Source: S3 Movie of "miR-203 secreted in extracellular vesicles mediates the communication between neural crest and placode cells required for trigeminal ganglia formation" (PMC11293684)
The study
The authors use chick embryos and explants to ask how neural crest and placode cells, which together form the trigeminal ganglion, communicate, and whether extracellular vesicles and a microRNA take part.

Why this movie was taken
It is part of the live imaging of co-cultured explants. Neural crest was electroporated with a pHluo-CD63 reporter (pseudocoloured yellow); CD63 is a tetraspanin used to follow exosomes, and the pH-sensitive pHluo is dark in acidic endosomes and bright at neutral pH, as outside the cell. Placode cells were electroporated separately with membrane RFP (magenta). The explants were placed side by side on fibronectin, cultured overnight and imaged by confocal microscopy at 37°C; co-cultures were filmed for 2 h. The text calls this movie a time-lapse. Single panel; no clock or scale bar is visible in the supplied frames, and the frame interval is not stated. Magenta is visible in the last supplied frame but not the first; the reason is not stated.

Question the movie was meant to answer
Where is the neural crest-derived pHluo signal found relative to the neural crest and placode cells, and does its distribution change during filming?

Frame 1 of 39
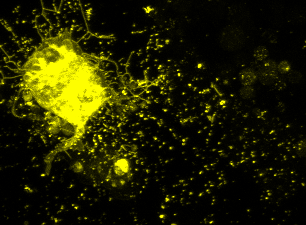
Neural crest and placode cells together build the trigeminal ganglion, and this co-culture asks whether crest-derived vesicles can carry material between them. Cells generally load CD63 onto vesicles inside acidic multivesicular endosomes, where pHluo is quenched. When these endosomes fuse with the plasma membrane, the vesicles escape as exosomes and the reporter brightens, while some CD63 stays on the cell surface. The movie can therefore follow where exposed crest CD63 goes, though a bright spot alone does not prove an exosome.

At the start, one neural crest cell, or a tight cluster, expresses the reporter so strongly that its body is saturated, hiding any single fusion events there. Its membrane extends into thin, branching processes and one thick, tapering protrusion, so CD63 lines the surface far from the body. The branched threads could be filopodia or retraction fibres left as the cell shifted on fibronectin.

Hundreds of puncta already lie well beyond these processes, so release or shedding probably went on during the overnight culture. They may be exosome clusters, migrasome-like remnants or membrane fragments. Dim, round, speckled bodies farther away could be cells carrying crest-derived signal, weakly expressing crest cells or debris. With no membrane RFP visible, placode cells cannot be identified, so transfer remains untested here.

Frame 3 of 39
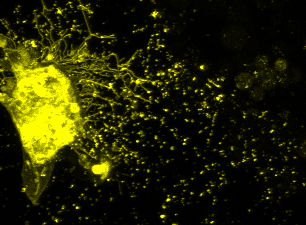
The neural crest cell or cluster is migrating away from the puncta field and leaving tethers behind. Its body has moved by about a quarter to a third of its own width, and the narrow protrusion on its advancing side has thinned, then been replaced by a broader, thin sheet ending in a point, probably a new lamella gripping fibronectin. Separate bright masses and dark, round areas seen during the move could be several cells or large vacuoles inside one.

On the trailing side, membrane has drawn out into a dense brush of CD63-lined threads. Several outer forks stay put while the body withdraws, so most of these are probably retraction fibres rather than newly growing filopodia. Bright beads along them could be fragments or migrasome-like swellings, making migration a plausible source of some puncta alongside exosome release. Chick cranial crest cells are known to leave both exosome-sized deposits and migrasomes on such fibres (PMC9270958).

Most distant puncta do not move, suggesting they are stuck to the substrate. A bright rounded body near the cluster shifts in the same direction, perhaps pulled by adhesion. Placode cells remain unidentifiable.

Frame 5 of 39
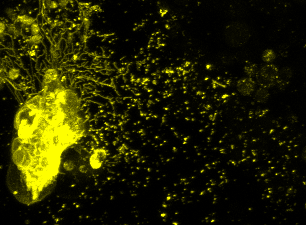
The neural crest cluster keeps migrating by pulling its bulk into a lamella that is already anchored. The rear withdraws quickly while the leading tip hardly advances, and the sheet at the front broadens into a rounded apron. Rounded outlines with darker interiors now show inside the mass; they could be separate cells, large vacuoles or blebs.

Behind it, CD63-lined threads fan out from the narrowed rear. The longest forked ones persist at first, then disappear, leaving mainly puncta where they ran. Some probably snapped and fragmented, which would make tether breakage a local source of puncta; others may simply have retracted.

Puncta in the open gap stay fixed on the substrate as the cluster pulls away, so its traction does not visibly drag them. Only some puncta beside the faint round bodies shift away from the cluster, so something other than the crest probably moves them. The faint round bodies rearrange among themselves, so they are not simply fixed to it. The bright body beside the cluster becomes ring-like and moves opposite to the migration, weakening my suggestion that adhesion pulls it along. Transfer to placode cells still cannot be judged.

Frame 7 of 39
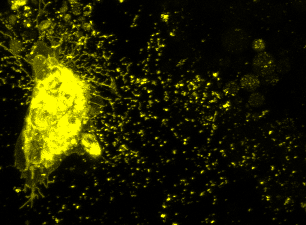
The neural crest cluster has reversed. Its leading edge first crept forward, then collapsed quickly as the bulk moved back toward its old trail. Where the lamella was, a branched, CD63-lined process remains, its ends close to the former edge, so these are probably retraction fibres still anchored to fibronectin rather than new filopodia. I described steady migration away from the puncta; the cluster is instead switching polarity, perhaps because cells within it pull in competing directions.

At the former rear, thin, dim membrane spreads over the base of the old tether field, suggesting protrusion there, while the surrounding threads become shorter and more beaded. This supports breakage as one source of local puncta, although the returning cells also cover some threads.

The bright ring-like body now abuts the cluster, with a concave membrane edge between them consistent with tension, so attachment is plausible again. Distant puncta largely hold their pattern, and placode uptake remains untestable.

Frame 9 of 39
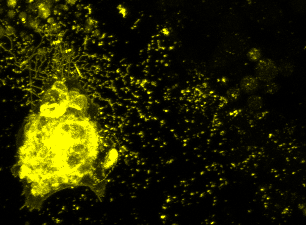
The neural crest cluster has turned back toward its former front, so the reversal I described was brief rather than a lasting switch of polarity. New membrane first spread around the anchored fibres there and formed a second, smaller foot near the bright body. The bulk then followed quickly, leaving a smooth concave edge between the two feet, as expected if contractile actomyosin spans two adhesions. The fibres probably served as ready-made anchors.

As its rear withdraws, the cluster uncovers ground crossed by long CD63-lined threads and puncta, further evidence that migration leaves membrane behind. Rounded compartments at the rear could be separate cells or blebs.

Puncta behind the trailing edge and across the open gap stay fixed, so the cluster exerts no visible pull on them. A compact group beside the faint round bodies instead shifts as one, first away from the cluster and then along the direction in which it is moving, while puncta nearer the crest hold still. This group is probably attached to something mobile that is unlabelled here, rather than to fibronectin. The bright body vanishes and reappears, perhaps through focus or overlap. Placode transfer remains untestable.

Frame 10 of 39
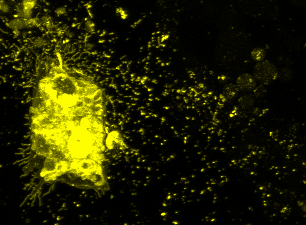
The neural crest cluster swings back toward its old tether field, its second return, so it is oscillating rather than migrating steadily. The foot farther from the bright body has collapsed into branched, CD63-lined fibres whose tips end near its former margin. Shorter fibres line the adjoining flank, which has also pulled in. This again fits membrane withdrawing faster than its anchors release. The second foot still holds near its earlier position, so adhesion is probably being lost unevenly and the cluster is stretched between the two ends.

At the tether-field end, the separate rounded lobes have given way to a broader front with a thin sheet and a single stout process. Since the lobes flattened so readily, blebs or loosely spread cells are both plausible. The bright body follows the cluster and becomes crescent-shaped with a trailing tail, consistent with being tugged, although it could be deforming itself. Distant puncta largely keep their pattern, showing no obvious new spread of crest CD63.

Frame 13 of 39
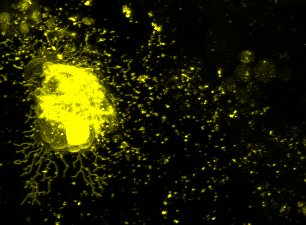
The neural crest cluster has let go of its former front and rounded up, but not in one step. The foot I described as collapsed first refilled with a thin sheet along its old fibres, so surviving fibres probably guide re-spreading. The cluster then kept a concave edge slung between both feet, until the whole margin pulled in quickly, as expected when contractility overcomes adhesion.

Its retreat leaves two branched CD63-lined arrays whose outer tips sit near the former corners, strong support for anchored retraction fibres. Forks probably arise where membrane between neighbouring anchors peels away. These fresh fibres are mostly continuous, whereas older ones at the opposite end look beaded; that fits gradual fragmentation into puncta, though no break is resolved here. Migrasomes are known to form on such fibres, but nothing identifies them here.

The bright neighbouring body disappeared early, through merging, overlap or focus. Puncta in the open gap hold their pattern, but the compact group near the faint round bodies moves together back toward the crest side, again as if carried by something mobile and unlabelled here. Placode cells remain unidentifiable.

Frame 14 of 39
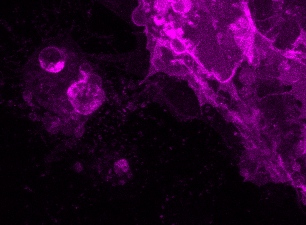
The placode cells can now be identified, because the view has switched from crest pHluo-CD63 to placode membrane RFP; the abrupt loss of pHluo is a channel change, not biology. The faint crest outline and puncta match the opening pHluo view, so this appears to be the first time point again and does not follow the last crest retreat.

Placode cells form a broad, connected sheet with bright, cord-like borders, probably folded or overlapping membranes, and a thin protrusive margin facing the crest cluster. In the same field, many crest puncta lie in the gap and some reach inside the sheet's footprint, as do several of the dim, speckled round bodies. Those bodies could therefore be in or on placode cells, but without both channels together, uptake is unproven. They could also be autofluorescent yolk or debris.

Two round, RFP-rich bodies sit within the crest cluster's footprint, one with a bright crescent. They could be detached placode cells or fragments, lying on the crest or engulfed by it. The faint puncta beyond the placode sheet mirror the crest puncta spot for spot at roughly a sixth of their strength, so they are mostly pHluo bleed-through; the haze around the bodies may be too.

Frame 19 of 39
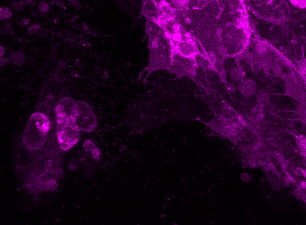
Two RFP-rich bodies travel with the neural crest cluster's faint, tapering outline, so they are probably attached to it or inside it, not lying loosely nearby. One keeps a thin rim while its dense contents shift from side to side. The other flattens, stretches, then divides into lobes, including thin-walled ones that look like blebs. They could be living placode cells being squeezed, or dying cells or fragments that the crest has engulfed. A smaller body drifts toward them, perhaps towed by the crest.

The moving haze recalls the cluster's early migration in pHluo, which supports a replay of the same time points in RFP.

The placode sheet stays in place while remodelling its cord-like borders. A thin, weakly labelled lamella spreads from its margin into the gap toward the crest, over ground that bears crest puncta. Such spreading could bring placode membrane to deposited vesicles, but uptake cannot be seen here. The faint puncta in the open gap are mostly pHluo bleed-through, so they should not be read as placode membrane shed into it.

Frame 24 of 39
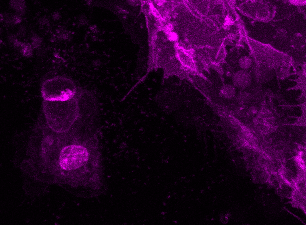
The placode cells change how they explore the gap. The faint lamella that had spread toward the crest withdraws, and a corner cell extends one long, straight process. Its tip advances while its base stays nearly fixed, so this is probably a growing filopodium, not a retraction fibre. It enters ground strewn with crest puncta, but capture is not visible. By the end, a rounded lamella is spreading again from the adjoining margin, so the margin protrudes, retracts and protrudes afresh.

The crest-associated bodies reorganise faster. The lobed one rounds into a wide, thin-walled sac, then a compact, dense body appears apart from an almost empty compartment. That compartment ends pressed flat against the other body, whose dense cap has swung to the contact side. Swelling vacuoles or engulfed material separating inside crest cells would fit, as would blebbing, dying placode cells.

The small outer body disappears, returns and is lost again, echoing the pHluo sequence. This strengthens the replay reading and suggests one body carries both signals, though bleed-through could explain that.

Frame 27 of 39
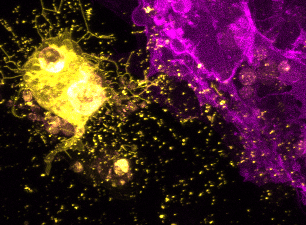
Crest-derived CD63 is already at the placode border when both reporters are shown together. This frame matches the crest shape at the start, so the movie has restarted with the channels merged; the jump is not a new event. Crest threads reach the placode margin, and many discrete puncta overlap the sheet, densest near its edge and sparser inside. Since pHluo shines at neutral pH, these puncta probably lie on or under placode membrane, or in compartments not yet acidified; overlap alone does not show uptake, and acidified cargo would go dark.

The two crest-associated bodies and several speckled ones carry both signals, fitting engulfed placode material or mixed debris, though bleed-through remains possible.

Before the restart, the placode's long process shortened to a stub, so its probing was transient, while its thin lamella kept spreading until it again reached far into the gap. The nearly empty sac left the capped body and came to rest against the dense one, so it is a mobile compartment, probably not a fixed bleb of either.

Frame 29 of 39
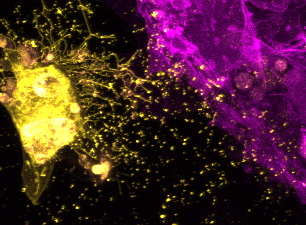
The neural crest cluster repeats its early advance, first on a thinned protrusion and then on a broad, pointed lamella, which confirms that the movie is replaying with both reporters merged. What is new is how the crest's remnants relate to the placode. As the bulk withdraws, CD63-lined fibres lengthen behind it, while the outer forks near the placode margin largely stay put. Anchored retraction fibres could thus deliver crest membrane close to placode cells, alongside exosomes.

Many puncta overlapping the placode sheet also roughly keep their pattern while its membrane cords and margin change. This favours many being stuck to fibronectin beneath the cells, although slow internal compartments cannot be excluded. One speckled, dual-signal body becomes clearly ringed by an RFP-poor zone, as expected for a vacuole or a gap in the sheet.

The two RFP-rich bodies move within the advancing CD63 outline, supporting engulfment or firm attachment. Speckled bodies on the cluster's flank are displaced around it, so they are probably more loosely held.

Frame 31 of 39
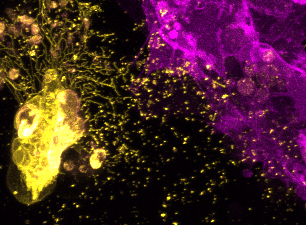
The placode cells now reach the ground where crest threads end. Their thin RFP lamella advances toward the crest while the crest bulk withdraws, and fine RFP strands mark its edge. The forked CD63 threads that met this margin persist at first, then vanish, leaving puncta beneath or on the new lamella and along its rim. Placode spreading over anchored crest remnants thus explains much of the new overlap without vesicles travelling. It could also help placode cells capture them, though no uptake is visible. Puncta farther out under the lamella stay fixed, whereas some along the sheet's edge creep inward, so the two may be held differently.

Within the crest cluster, the merge sorts compartments that could have been cells or vacuoles. The lobes on the flank facing the placode have RFP-rich rims and little CD63, so they probably belong to the deforming RFP body. On the opposite flank the large dark compartment with a bright cap is the other RFP-rich body, and only the smaller lobes beside it carry mainly CD63, as crest cells, blebs or vacuoles.

In the placode sheet, the speckled body's RFP-poor ring gives way to a separate dark space beside it, which weakens the case for a close-fitting phagosome.

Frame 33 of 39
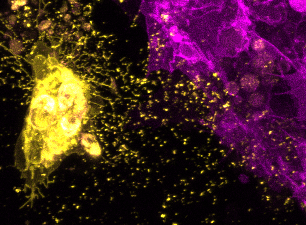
The neural crest cluster is reversing, and its RFP-rich bodies are drawn back with it. The front first creeps outward while thin membrane spreads at the old rear, then the bulk withdraws, leaving anchored CD63-lined fibres. A thin-walled, RFP-rimmed sac bulges from the flank facing the placode, then is no longer distinct as rounded RFP bodies sit within the CD63 outline. Engulfment fits, but bodies lying on top could look the same.

The placode margin is remodelling unevenly: its strongly labelled corner and fine strands pull back, while the faint lamella beside it holds and spreads slightly toward the crest. Puncta at this margin rearrange more than those in the open gap, so placode traction probably moves some, through membrane or matrix.

The speckled, dual-signal bodies in the placode footprint shift around one another, one moving toward the dark space as it closes. They are thus not simply stuck to fibronectin; placode cells probably carry or push them, though internalisation remains unproven.

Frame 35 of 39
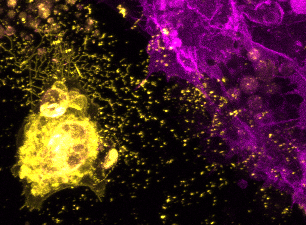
The placode margin carries crest CD63 with it. As the faint lamella withdraws from the gap, a compact group of puncta near the sheet's edge shifts inward together by several puncta-widths, then slides along the margin, while puncta under the lamella's outer part do not move at all. The overlap therefore contains two populations: remnants stuck to fibronectin, and puncta attached to, pulled by or inside placode cells. This is the clearest sign so far of placode hold on crest material, though traction through membrane would look the same as uptake.

The corner cell also begins a fine process toward the crest, and a CD63-positive streak lies along it. That streak was already in place, so chance overlap with a deposited remnant is at least as likely as capture.

The neural crest cluster spreads again at its former front, and its RFP-bearing bodies move with it. Thin CD63-lined membrane first refills the space around the anchored fibres and forms a second foot; then the bulk follows and rounds up, uncovering old threads at the rear. There, a pale RFP-rimmed sac with a bright cap protrudes beside lobes carrying mainly CD63. So the rear compartments I left as cells or blebs are mixed: probably engulfed or attached RFP material beside crest blebs or vacuoles.

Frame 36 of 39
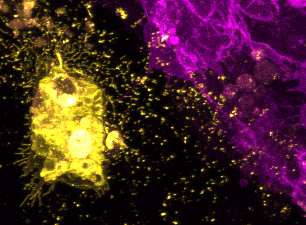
The placode corner cell's process keeps growing toward the neural crest, its tip now well past the CD63-positive streak and much closer to the cluster's flank. The streak has barely moved, so the process probably grew alongside a remnant stuck to fibronectin. That weakens my capture candidate, although brief contact remains possible, and no pHluo is seen moving back toward the placode cell body.

The crest cluster swings back toward its old tethers. It leaves branched CD63-lined fibres at the collapsed foot while the other foot holds. The thin-walled sac that protruded at the tether-field end now lies within the CD63 outline, its dense cap facing inward, and the second RFP-bearing body appears as a compact oval instead of a swollen, multi-chambered one. Crest membrane spreading around or beneath this material would fit, but a projection cannot separate that from engulfment. Most distant puncta hold their pattern, with no obvious new spread into the placode sheet.

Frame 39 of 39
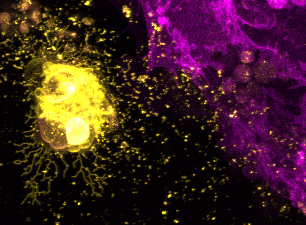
The neural crest cluster loses its last hold at the former front and rounds up, completing the merged replay. The surviving fibres first refill with thin membrane, then the margin pulls in quickly, leaving two branched CD63-lined arrays. These carry almost no RFP, so they are crest membrane left on fibronectin, on the side facing away from the placode sheet.

The placode process withdraws before the end, while CD63 puncta remain where the streak lay, so it carried no visible cargo home. The thin lamella, however, spreads again far into the gap, and the puncta near its base ride outward with it, while those farther out stay fixed. The same group had moved inward when the lamella withdrew, so these puncta are probably coupled to the placode, on its surface, beneath it or inside.

Within the crest, a CD63-lined ring surrounds the capped body, and the RFP-rimmed sac ends against the dense one. Crest membrane wrapping placode-derived material fits, though draping could look the same.

Overall, exposed crest CD63 is at crest membrane, in the gap and over placode cells. Its clearest changes are crest membrane shed during retraction and puncta moving back and forth with the placode margin; uptake and exosome identity remain unproven.

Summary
The frames make one sequence of 13 time points shown three times: pHluo-CD63 (frames 1–13), placode RFP (14–26), then both (27–39). No clock is visible. Spanning the 2 h evenly would give steps of roughly 10 minutes, but two companion time-lapses carry clocks of about 2.5 and 5 minutes per frame, so this one may be faster and shorter.

CD63 is known to reach the surface when endosomes fuse with the plasma membrane, releasing exosomes, and pHluo brightens at neutral pH. Here, hundreds of crest puncta are already deposited at the start. The crest cluster, which may be one vacuole-filled cell, then oscillates: it advances (frames 1–5), turns back by 7, returns forward by 9, and withdraws and rounds up by 13. Membrane repeatedly spreads over or around anchored fibres, then pulls in faster than its adhesions release, leaving branched CD63-lined threads. Older threads become beaded or vanish, leaving puncta.

The placode sheet mostly stays put but probes the gap. Its lamella spreads over puncta (frames 14–19, 27–32), withdraws (21–22, 34–35) and spreads again by the end (24–26, 37–39); a fine process extends and retracts (22–25, 35–38). RFP-rich bodies travel with the crest.

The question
Partly answered. Crest CD63 lies on the crest cluster and its fibres, as puncta across the gap, and over the placode sheet, densest near its edge. The merged frames 27–39 show this best, and the overlap exists from their first time point.

The distribution changes in two places. Near the crest, fibres form, bead and disappear (frames 9, 31, 39). At the placode border, a group of puncta moves with the margin: from frame 33 to 34, as the lamella withdraws, all 10 that could be matched shift inward, and from 36 to 37, with the lamella spreading again, 11 of 13 shift back outward. Of the puncta farther out, none of 10 and none of 12 moved. Some overlapping puncta are therefore fixed to the substrate and others are coupled to placode cells. I saw no clear wave of new signal entering the placode.

A projection cannot place puncta inside rather than beneath placode cells, and acidified cargo would go dark. In a companion z-stack of this co-culture, described by its authors as showing uptake, about nine in ten gap puncta lie in the lowest slices, against about four in ten bright spots over the placode, so many there are raised off the substrate. These include the speckled bodies, which could be yolk or debris. Uptake is thus supported but not shown here, and exosome identity and microRNA transfer remain unproven.

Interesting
1. Some puncta over the placode move with its margin, outward and inward, while neighbours stay still. I am confident of the coupling, but not whether it is surface capture, membrane traction or uptake. No puncta visibly travelled home along the long process. Add a pH-insensitive CD63 tag with fast z-stacks, and test placode cells on cell-free crest trails with endocytosis blocked.

2. Retraction fibres probably feed the puncta field, so some crest signal may be migrasomes or membrane fragments. Chick crest cells make both exosomes and migrasomes (PMC9270958), and in cancer cells pHluo-CD63 puncta on such fibres matched small vesicles (PMC7190671), so position on a fibre cannot decide. I am confident that fibres are left behind, moderately confident that they fragment. Image faster with a TSPAN4 migrasome marker, and compare puncta after blocking exosome release or crest migration.

3. Crest cells may engulf placode material: RFP-rich bodies move within the CD63 outline, and a CD63-lined ring surrounds one (frame 39). One sac has over twice the RFP expected from pHluo bleed-through, and the companion z-stack places both bodies at heights within the crest, one surrounded by CD63. This would be exchange in the opposite direction, perhaps clearance of dying cells. Confidence is high for tight association, moderate for engulfment. Use single-label controls, and apoptosis and lysosome markers.

